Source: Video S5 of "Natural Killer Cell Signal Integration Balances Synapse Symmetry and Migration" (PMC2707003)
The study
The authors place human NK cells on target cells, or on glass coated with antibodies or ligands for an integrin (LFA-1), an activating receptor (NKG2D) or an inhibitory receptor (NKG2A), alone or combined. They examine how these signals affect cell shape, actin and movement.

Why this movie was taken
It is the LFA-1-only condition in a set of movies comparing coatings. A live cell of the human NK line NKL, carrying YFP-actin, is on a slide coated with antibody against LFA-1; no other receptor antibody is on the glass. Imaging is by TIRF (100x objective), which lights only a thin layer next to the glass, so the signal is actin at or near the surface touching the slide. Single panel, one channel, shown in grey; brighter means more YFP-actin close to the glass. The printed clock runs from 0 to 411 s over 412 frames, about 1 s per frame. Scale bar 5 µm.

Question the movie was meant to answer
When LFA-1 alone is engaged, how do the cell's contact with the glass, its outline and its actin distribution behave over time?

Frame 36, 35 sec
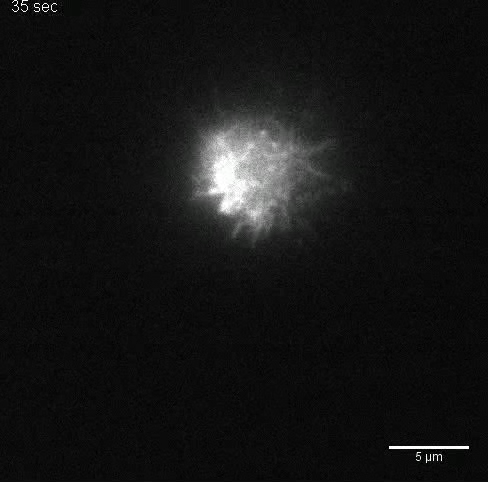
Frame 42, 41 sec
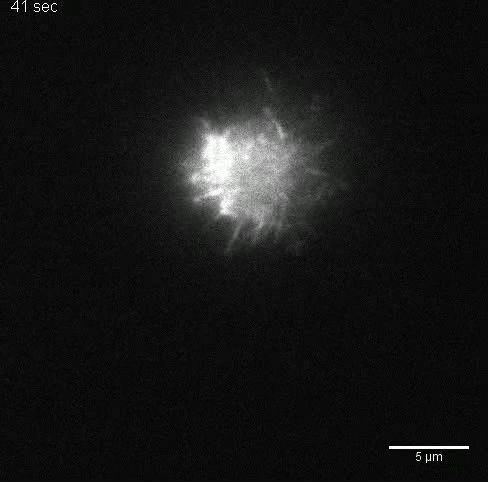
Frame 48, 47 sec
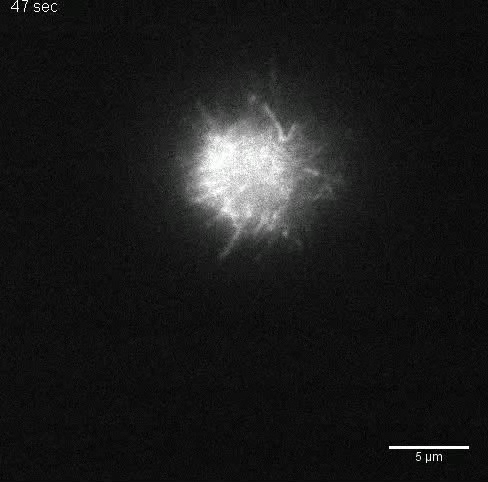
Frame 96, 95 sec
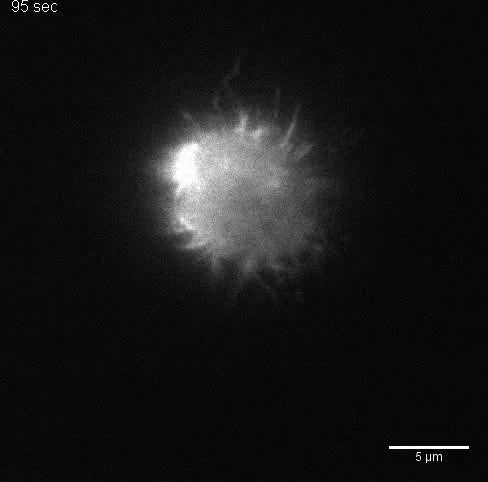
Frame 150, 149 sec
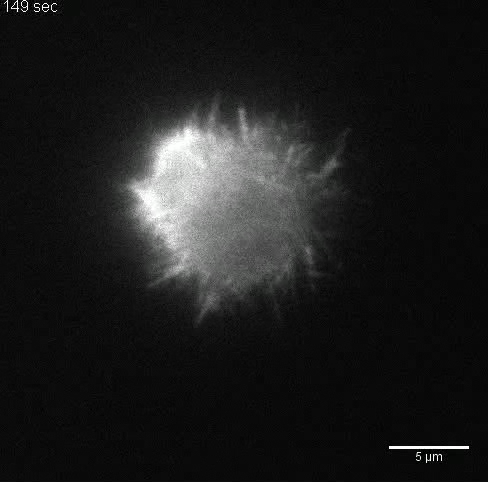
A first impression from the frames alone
Rhythmic one-way actin waves travel round part of the rim about every 17-18 s on LFA-1 antibody alone. Frames: near-glass YFP-actin flares at the lower margin near 32, 51, 68, 86, 104, 122, 140, 156, 172, 190, 207 and 224 s, then appears farther round the left flank about 10 s later, always in the same direction. The kymograph shows repeated slanted streaks on this flank between about frames 170 and 235, consistent with a moving zone. Established: cortical and ventral actin waves occur in other cells, and actin filament transport is usually slower than the roughly 1 µm/s seen here. Inference: an excitable assembly zone handed on from region to region, with recovery setting the beat. The background does not mention any rhythm, and no activating-receptor antibody is present. A travelling zone of closer membrane contact remains possible.

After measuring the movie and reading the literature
Actin flares sweep a killer cell's edge rhythmically
In the one natural killer cell filmed on glass that grips only its LFA-1 adhesion receptor, near-glass actin signal flared along the lower edge and then up the left side in 12 of 12 beats, about every 17 seconds for more than three minutes, and lost that regular order as the cell stretched out.

What cannot be tested comes first. There is one cell on LFA-1 antibody alone, no membrane marker and no inhibitor, so neither the cause of this rhythm nor its mechanism can be settled from these files.

What is seen is clear. For about 200 seconds after landing, this natural killer cell's near-glass actin signal beats. A flare breaks out along the lower edge, appears on the left flank and upper left about 10 seconds later, and starts again below 17.4 seconds after the last one. Twelve of 12 beats between 32 and 226 s follow this order.

The movie was contrast-stretched frame by frame, so I used quantities that gain cannot alter: rim over centre, ratios of sectors, local contrast and the actin centroid. The period stands well outside slow-noise surrogates. A 10-second lag is about half a cycle and does not prove direction; ordered peak times from lower edge through left and top, and a clockwise centroid, do support one.

The claim has limits. The lower edge fires almost together, and there is a node at the lower left, where no rhythm is measurable. A full lap is found in only 5 of 12 beats, and one beat leans the other way. The far right rim is nearly silent. So two out-of-phase sites remain almost as good a description as one travelling zone. Regular order is lost near 236 s as the cell elongates, although weaker beats of the lower rim persist.

Focus wobble is unlikely because sectors are out of phase and filopodia outside the right rim stay steadily sharp. None of four other TIRF movies repeats the rhythm. One of them also engages LFA-1, but for only 82 s; another, on NKG2A, has a weak 19 s component with the same sense.

Fresh puncta at the lower edge favour actin assembly; the diffuse left-flank brightening fits cytoplasm or membrane approaching the glass. I lean to a cortical oscillation, at about 55%, with moving contact close behind. Excitability and recovery timing are inference.

The paper describes waves for NKG2D and, for LFA-1, only asymmetric filopodial spreading; its text and Figures 2-4 report no LFA-1 rhythm, and its edge-velocity map on anti-LFA-1 shows no obvious one. The nearest published behaviour I opened is the fast rhythmic wave of antigen-stimulated mast cells (related); known integrin-dependent ventral waves are far slower. What remains new is the setting, an NK cell with only an integrin antibody on the glass, in one cell.

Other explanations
1. Closer contact moving round the cell: rocking or a circulating bulge, with actin passive (about 40%). For: TIRF weights proximity; diffuse left flank; area and apparent edge oscillate; smooth stages with dark spots alternate with textured ones. Against: puncta appear at the lower rim, but approach could also reveal them. Not excluded.
2. Two coupled sites alternating rather than one travelling zone (a description that cuts across best explanation and rival 1; not excluded). For: lower edge nearly synchronous, node near 142 deg, full winding in 5 of 12 beats. Against: ordered delays across left and top, non-zero centroid rotation.
3. Focus or illumination wobble (about 2%). Against: sectors out of phase; sharpness of filopodia outside the right rim has 3% of its power in the band. Against that: rim-right and interior sharpness carry 32% and 38%.
4. Display stretch as cause (about 1%): one gain per frame cannot order phases round the rim.
5. Duplicate or near-identical frames: none found.
6. Chance in slow noise: p = 0.0005 (period), 0.002 (rotation).
7. Mitotic cortical waves (about 2%): the cell was landing and later elongates; cell-cycle stage unknown.

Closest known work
NEAREST, PMC5762918 (passages opened): antigen-stimulated mast cells show rhythmic ventral waves of actin machinery and F-BAR proteins at about 1 um/s in TIRF, modelled as membrane-shape-coupled pseudowaves. Same: immune cell, TIRF, rhythm, um/s. Left as new: an NK line, on anti-integrin without an activating-receptor antibody, ordered along the contact rim; n = 1.
PMC10985548 (opened): mast-cell formin/actin waves, oscillation scored as a spectral peak within 0-40 s; same time range, different cell and trigger.
PMC11378572 (opened): Arp2/3 and formins in mast-cell waves.
PMC3206032 (opened): integrin-dependent ventral actin waves at 1.6 um/min in U2OS and others; far slower. That paper checked with epifluorescence and confocal that its waves were not a TIRF proximity artefact, the check missing here.
PMC12936205 (opened): outward actin waves in T-cell synapses on anti-CD3 plus ICAM-1; no rim-circling 17 s beat in the passages read.
PMC13281794 (abstract only): periodic waves in mitotic mast cells.
Memory leads, not opened: Dobereiner 2006 lateral membrane waves; Bornens 1989 periodic cortical activity in lymphoblasts; Wu 2013 (PMC3557052). Any could narrow the novelty.
Searches for NK actin waves and LFA-1-driven periodic actin gave no match.

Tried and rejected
Total and raw rim intensity: unusable, per-frame stretch. Whole-cell focus wobble: not supported. Speed through the lower-left sector: cannot be read, low-amplitude node. Full rotor in every beat: rejected, 5 of 12. Regular rotation after 236 s: rejected. Repeat in S2, S3, S4, S6: not found. Rotation index as a stand-alone test: not specific, 0.41 in S3.

